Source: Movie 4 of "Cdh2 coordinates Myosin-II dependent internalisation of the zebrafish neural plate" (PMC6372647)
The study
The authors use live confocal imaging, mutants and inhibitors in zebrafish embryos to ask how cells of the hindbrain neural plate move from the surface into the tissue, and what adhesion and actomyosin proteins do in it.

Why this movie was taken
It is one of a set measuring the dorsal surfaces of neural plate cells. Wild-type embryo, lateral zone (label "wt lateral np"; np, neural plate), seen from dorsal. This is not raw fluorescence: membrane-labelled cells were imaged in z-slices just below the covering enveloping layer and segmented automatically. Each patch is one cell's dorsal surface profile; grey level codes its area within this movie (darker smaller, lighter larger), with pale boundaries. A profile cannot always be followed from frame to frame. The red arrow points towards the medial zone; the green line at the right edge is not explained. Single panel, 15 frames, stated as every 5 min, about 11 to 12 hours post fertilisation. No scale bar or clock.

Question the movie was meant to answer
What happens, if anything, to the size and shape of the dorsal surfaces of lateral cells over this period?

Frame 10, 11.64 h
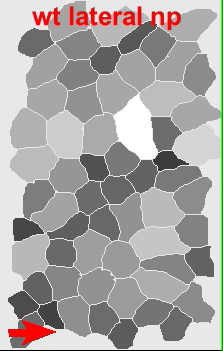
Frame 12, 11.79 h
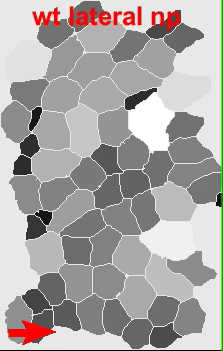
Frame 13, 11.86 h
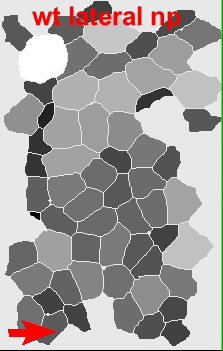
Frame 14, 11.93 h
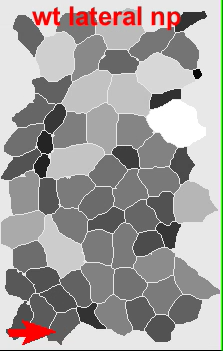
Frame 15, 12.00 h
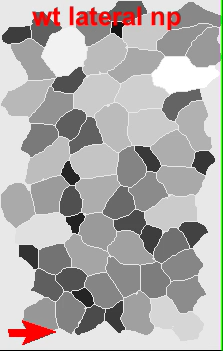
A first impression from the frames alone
A supracellular row of small dorsal faces that travels with the tissue. Seen: small faces first appear as separate groups in frames 11-12, form a nearly continuous column in frame 13, have larger cells on both sides in frame 14, and persist as a looser row in frame 15, moving medially with the mosaic. The background does not mention it. Inference: it could be a compartment or plate-border line with shared junctional tension, an incipient groove or hinge where the sheet bends, or a line of cells being crowded between two populations. Its members widen and narrow independently, which argues against one simple cable.

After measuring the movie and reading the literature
Short line of small cells, probably coincidence
In one movie of cell outlines at the side of a zebrafish neural plate, five stacked cells with small or narrowing faces line up for about 15-20 minutes and move with the tissue, but the line is short, is hardly more than chance would give, and is not shown to be a structure.

The decisive tests cannot be run here: there are no raw z-stacks, no fate markers, no en face myosin in this zone, and no second wild-type lateral movie. What follows rests on one row in one embryo.

As the hindbrain neural plate converges, cells near the midline shrink their dorsal faces and sink in, while lateral cells on average keep theirs. The first reader saw, on the lateral side, a line of small faces forming late and travelling with the tissue.

The cells are there. I re-segmented the outlines and followed five vertically stacked cells by their neighbours. All five were found in frames 12-14, four of five in frames 11 and 15. Four of five were small (below 0.75 of the median) in frame 13, three of five in frames 12 and 14. Three (B, C, D) are clearly small; A and E begin at normal size and narrow. They move medially with the larger cells beside them, and larger cells come to lie lateral to them. This is not a single-frame slip.

Much speaks against the larger claim. The row spans about a third of the field, not the length of the plate. A second small pair below it is lost after frame 12, and early on the row is largely the edge of the mosaic. Against shuffled mosaics, two of fifteen tests in frames 11-15 fall below 0.05, uncorrected and after picking the row by eye; by area the best is p=0.105, and frame 15 shows nothing. The medial wild-type and cdh2 mutant movies show no chain beyond chance (0 of 2), but they are not the same zone.

Nothing points to a shared cable. B triples while E narrows and D stays level, and the myosin movie shows strong dorsal signal medially. Transverse views show no lateral groove but a sloping surface, so fixed-depth slicing may add small profiles.

The source paper already reports small profiles among lateral cells and cell-by-cell contraction. Its lateral '60 min' panel is frame 11 by eye, before the column is assembled. The nearest other paper, from 2025 on the same surface, reports oscillatory contractions, about 25% mediolateral narrowing of cohorts and 41 of 53 neighbour pairs kept together. Such behaviour would let unrelated small cells narrow, fluctuate and travel in order. Lines of constricted cells at hinges are known in Xenopus, and hingepoints in zebrafish forebrain.

Verdict: five real neighbouring cells in a short line; most likely coincidence within known heterogeneity, perhaps helped by section geometry. 'Supracellular' is not supported, and the cause is untested. Low interest.

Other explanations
1. Section depth or mosaic edge, about 25%. For: profiles are slices 5-7 um below the EVL; the transverse wild-type movie shows a surface sloping laterally; the row enters at the mosaic edge. Against: larger cells lateral to it in frames 14-15, so a simple one-way slope is not enough. Deciding test not possible here: raw stacks and reslices are not supplied. No lateral groove was visible in Movie 1, but that is one plane and probably another embryo (inference).

2. Neural plate border, incipient hinge or crowded line, about 10%. For: position, larger flanking cells, narrow members. Against: five cells in one embryo, no notch in Movie 1. Fate markers and further embryos would be needed; not available.

3. Shared supracellular actomyosin cable, about 3%. For: alignment only. Against: members widen and narrow independently; in the Movie 5 frames inspected the strong dorsal myosin is medial, without a clear isolated lateral spot, though a thin cable seen end-on could be missed. Needs en face myosin in this zone or laser cuts; not available.

4. Grey-scale artefact: rejected as the cause, because areas come from outlines. The display does look stretched within each frame (a near-white cell in every frame), so brightness should not be compared between frames.

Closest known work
Nearest: PMC12509490 (2025, same region and stage; passages opened). Same: superficial hindbrain neural plate cells at about 10-12 hpf, from the midline to ~70 um lateral, narrowing mediolaterally, contracting in oscillations, mostly keeping neighbours. Different: no aligned lateral row in the passages read (the whole paper was not read). What is left as new is only the alignment of five such cells, which is not established as non-random.

PMC6372647 (source, opened): the same cells; heterogeneity reported, no row.
PMC10733383 (passages opened): Xenopus, small apical cells interspersed with AP-elongated cells at medial and dorsolateral hinges. Different: frog epithelium, identified hinges.
PMC7846805 (passages opened): zebrafish forebrain medial and dorsolateral hingepoints; describes an apparent lack of hingepoints in teleost hindbrain/trunk. Dorsolateral clusters are deep-layer cells.
PMC10659374 (passages opened): zebrafish anterior fold-and-fuse neurulation, constriction at the midline; no lateral row in the passages read.

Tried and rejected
A first threshold segmentation merged many cells and was replaced by a ridge-based watershed, which still loses or merges some pale cells; label n3 in frame 12 of a check is a mislabel and is ignored. Chain tests by smallest 15% and 25% of areas gave, in frames 12-14, p=0.113, 0.120, 0.120 and 0.512, 0.086, 0.465; in frames 11 and 15, p=0.49-1.0. Width and fixed-threshold versions were then tried; results are given above. A groove in transverse Movie 1 and lateral myosin foci in Movie 5 were looked for by eye and not clearly seen. Cell matching from frame 14 to 15 is ambiguous for B and C. A check did nothing.

